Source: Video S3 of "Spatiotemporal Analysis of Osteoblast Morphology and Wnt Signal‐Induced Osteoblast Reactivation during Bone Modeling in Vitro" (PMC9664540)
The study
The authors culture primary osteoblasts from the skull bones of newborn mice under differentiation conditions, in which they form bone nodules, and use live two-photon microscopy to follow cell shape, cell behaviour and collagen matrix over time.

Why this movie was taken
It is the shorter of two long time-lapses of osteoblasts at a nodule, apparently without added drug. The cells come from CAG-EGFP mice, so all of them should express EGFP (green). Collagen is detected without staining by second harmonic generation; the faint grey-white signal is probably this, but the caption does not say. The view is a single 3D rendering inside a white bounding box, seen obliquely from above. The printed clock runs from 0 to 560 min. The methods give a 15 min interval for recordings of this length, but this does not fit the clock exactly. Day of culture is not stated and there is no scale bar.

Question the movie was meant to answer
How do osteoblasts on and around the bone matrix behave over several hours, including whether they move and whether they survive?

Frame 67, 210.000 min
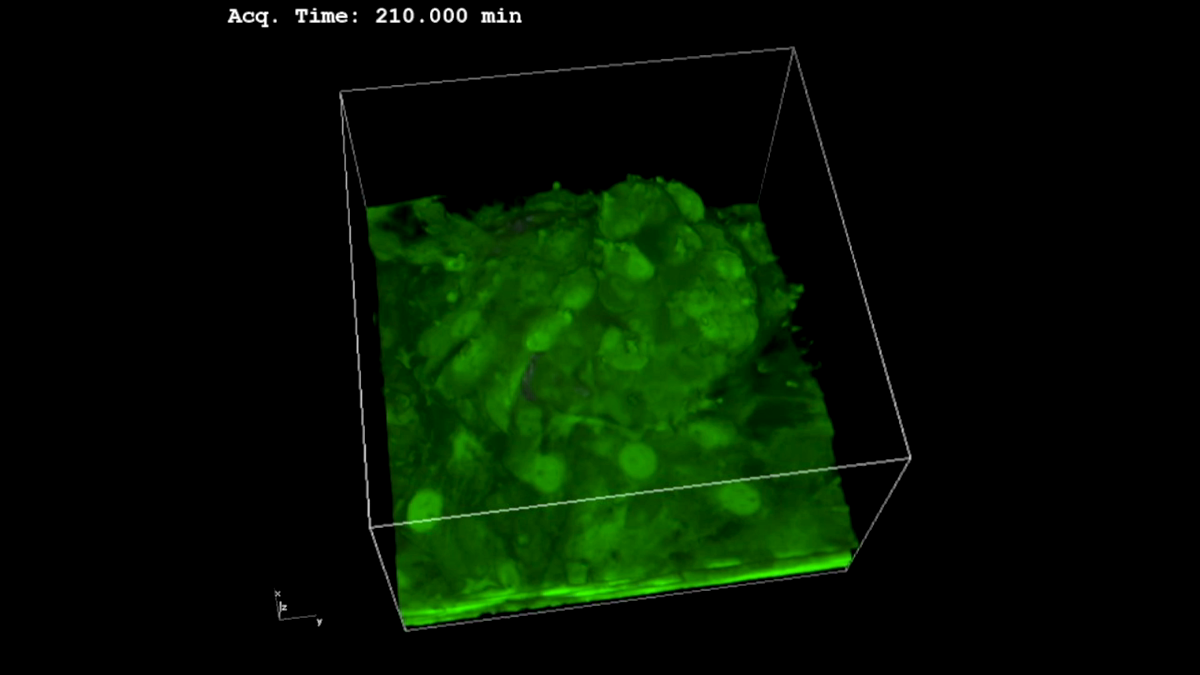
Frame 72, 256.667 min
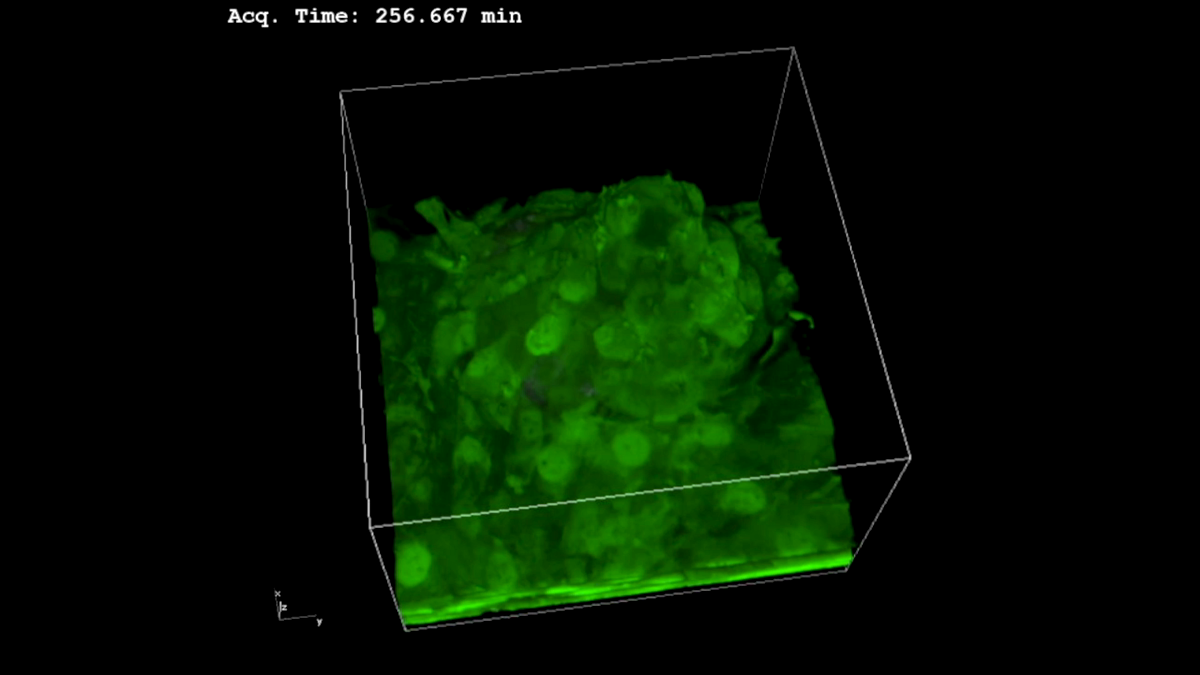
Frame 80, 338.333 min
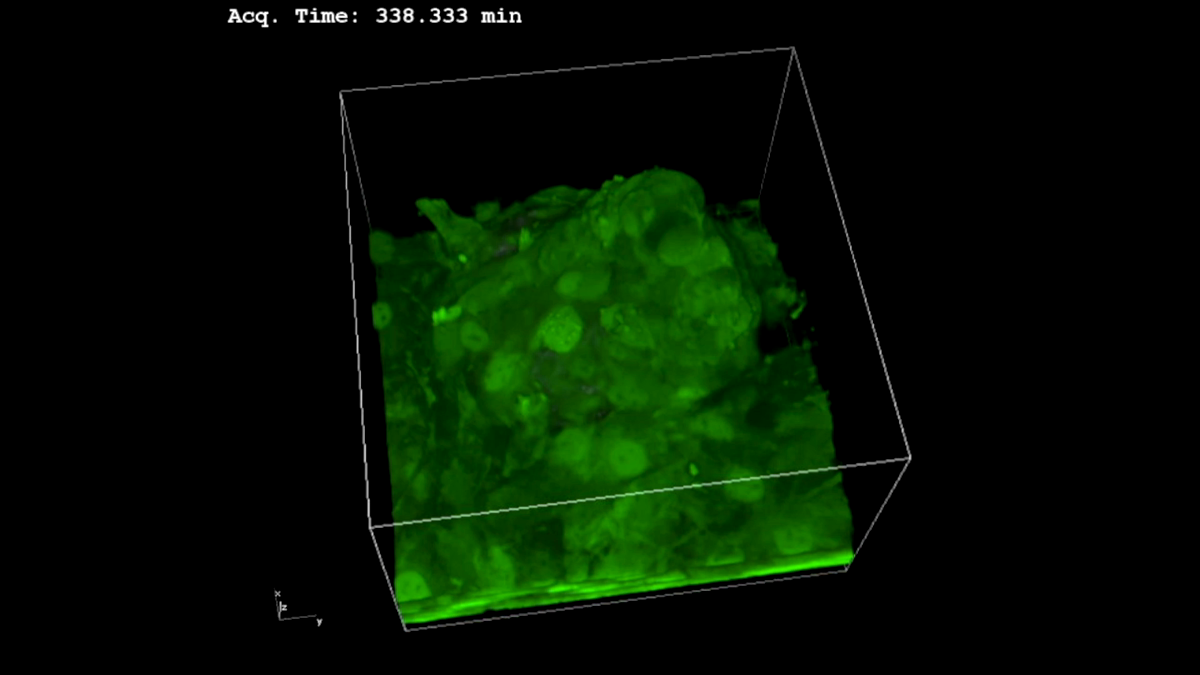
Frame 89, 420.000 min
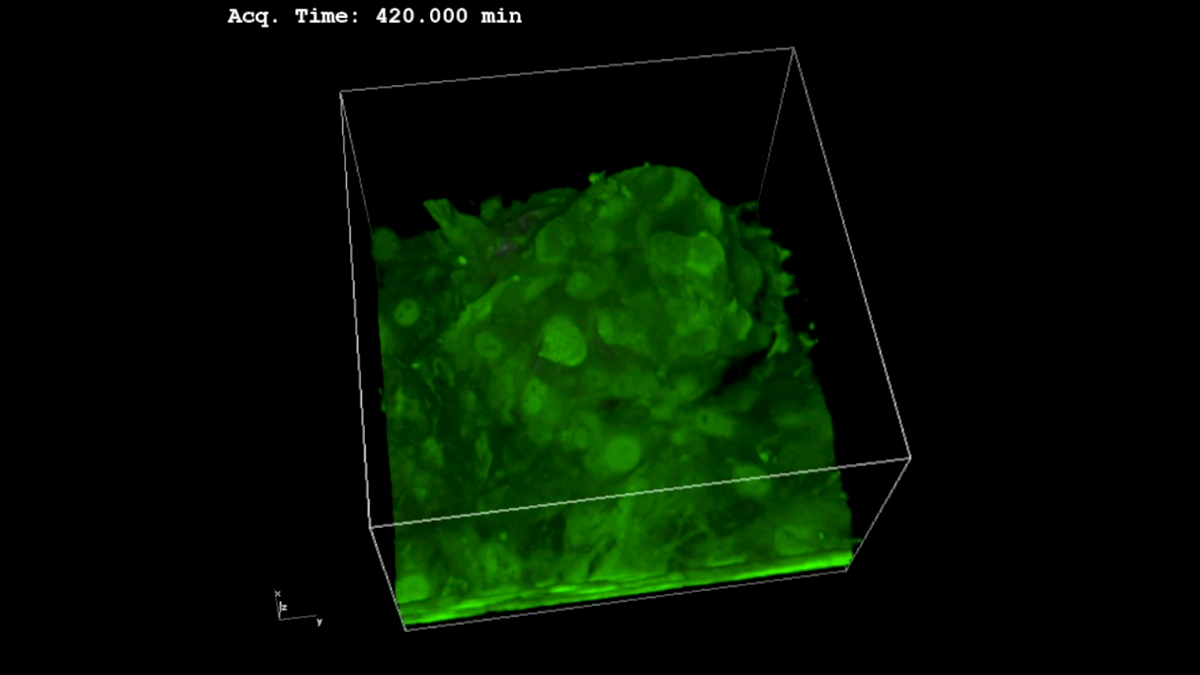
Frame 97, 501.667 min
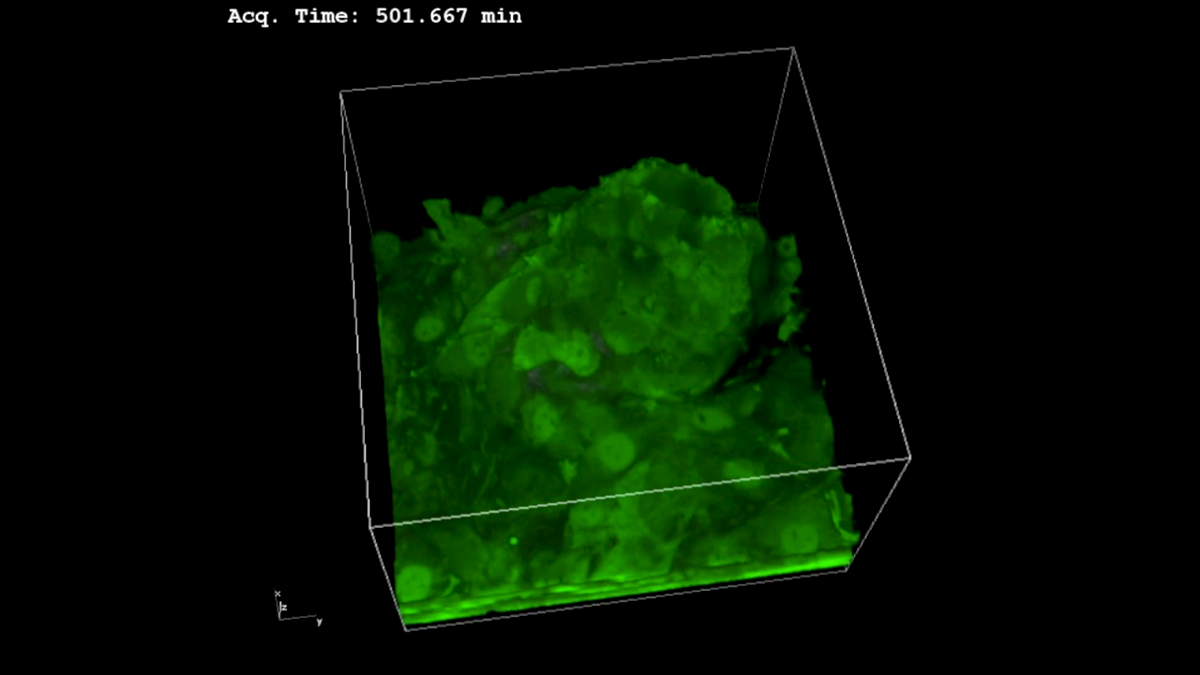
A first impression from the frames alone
A spindle-shaped osteoblast becomes rounded, then relocates over exposed matrix through a dumbbell shape. Frames: what is probably one cell goes from spindle to oval (72), elongated (78), round and speckled (80), smooth with a point (91), arm with budded tip (93), two lobes joined by a neck (97), and finally one body where the new lobe was (103). A nucleus-like spot is in the old half first and in the new half at the end. Inference: the nucleus and cytoplasm passed through the neck, a rounded, bleb-assisted movement unlike the flat crawling seen at the foot. Two motility modes, one on the matrix and one on the sheet, would be worth knowing. Aborted division or a neighbour replacing it remain possible.

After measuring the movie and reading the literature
One bone cell moves its nucleus into a protrusion
On a lab-grown bone nodule, one rounded bone-forming cell sent out a broad arm, its single visible nucleus moved over into that arm, and the old half shrank away, showing more of the collagen-like material; this was seen once, in one cell of one movie.

One nodule-flank osteoblast in Video S3 carries out what looks like a complete migration step: 1 cell, 1 event, no repeat. Labels for nucleus, membrane and actin, faster imaging and inhibitors would be needed to settle the mechanism and are not available, so mechanism is untested.

The movie holds only about 23 distinct images, roughly 25 min apart. A bright cell goes from elongated (aspect ratio 2.55 at f67) to nearly round and speckled (1.08 at f80). It gains a small point at f91, an arm at f93, two lobes at f97 (solidity 0.74), then becomes one body again. The early link is least certain, because spindle-shaped neighbours touch it.

The first reader's refutation test was two nuclei at the dumbbell stage. I find one clear nucleus. A body of about 690 px with a nucleolus-like spot sits in the right lobe at f93 and f97, in the middle at f99, and in the new body at f102. It moves about 32 px left, mostly in one interval, while three well-tracked neighbours drift right by 2 to 16 px. The old lobe shrinks to a wisp, and grey collagen-like signal there rises from 0.2 to 14.3. A control limits this: the spot measure finds a bright neighbour nucleus in 5 of 5 renderings, but a dim one only just, and the left lobe at f97 scores 7.5, just under the cut-off of 8. Two weak spots also lie in the f93 arm. A faint second nucleus is therefore unlikely, not impossible.

Two parts of the interpretation do not hold. The neck, 21-23 px, is about as wide as the nuclear short axis, so there was no tight squeeze. 'Bleb-assisted' is weak: the paper's blebs last about 27 s, cover about 5 square microns and are rare on faces touching matrix, whereas this lobe is nucleus-sized or larger and grows over successive images. A large stable bleb remains possible. A separate mode on matrix versus sheet was not tested.

S4 gives no clear repeat; the other four movies are too short or too small to judge. The paper uses this movie for high motility with little apoptosis and plots faster movement on matrix; its text and Figs 1, 3, 4, 6 and S7a-c do not show the step. Motile, rounded, ruffling cells on calvarial nodules are known (PMC6759523), as is the order protrusion, widening, transfer in confined cancer cells (PMC11338266). What remains new is one well-resolved example, mildly useful as a lead against small blebs as this cell's engine.

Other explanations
1) Division, completed or aborted (about 5%): rounding at f80-89 fits, but a nucleus-like body is visible at f91-93, and one clear nucleus and one body remain at the end. A faint second nucleus at f97 is not strictly excluded.
2) Neighbour replaces or overlaps it, or two cells touch (about 10% for f91-102): a nucleus of the same size would have to vanish on the right as one appears in between; f99 catches it midway. For the link f67 to f80 the risk is about 25%: spindle neighbours abut it and one mask merges.
3) Drift, tilt or rendering (about 3%): neighbours move oppositely, by less.
4) Uncovering of a cell already there as overlying cells leave: may explain part of the area increase, not the nuclear shift.
5) Dying cell breaking up (about 2%): mean brightness stays near 120-132 from f89 on, the nucleus stays intact, the cell re-forms as one body.
6) Giant stable bleb with cytoplasm flow (about 15-20%, as a mechanism within the best explanation): cannot be excluded without an actin label and faster imaging.

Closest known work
Nearest opened: PMC6759523 (passages): time-lapse of mouse calvarial cultures; Dmp1-positive cells move freely in and around forming nodules at a mean 4.8 micron/h, slowing to 0.7 when mineralizing; nodule cells more rounded with extensive ruffling. Same: motile, rounded cells on nodules. Differs: the passages read contain no nucleus-into-protrusion sequence. What is left as new is only that sequence, in 1 cell.
PMC9664540 (source, opened): same movie; high motility and blebbing, not the nuclear step.
PMC11338266 (opened, passages): cancer cells in 3D dumbbell-shaped cavities put a lamellipodia-like protrusion into the next cavity; it widens to a near half-circle and the cell body follows. Same order; differs: imposed channel, another cell type.
PMC10982105 (opened, passages): two-photon in vitro remodelling; spherical osteoblasts at resorption sites; no such sequence in the passages.
PMC9337749 (bleb migration review), PMC4328143 (stable-bleb cells), PMC7490296 (neurons: leading process, then cell body), PMC9259016 (zebrafish osteoblast elongation and migration): search results only, not opened.

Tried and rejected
Duplicate-frame and saturation check: duplicates found, no saturation. Division tested by looking for two nuclei: one clear nucleus; positive control on neighbours works for a bright nucleus and only marginally for a dim one. Drift: opposite direction, one of four tracks failed. Squeeze test: neck about equal to the nuclear short axis, so 'passing through a narrow neck' is dropped. The f78 elongation measure is rejected as a merged mask. Search by eye for more dumbbells on the nodule: none clear. S4-S6 montages: none clear. Clock crop in a check missed the text; times come from the supplied sheets, and 548 min for f102 is interpolated. No absolute speed is claimed, as there is no scale bar.

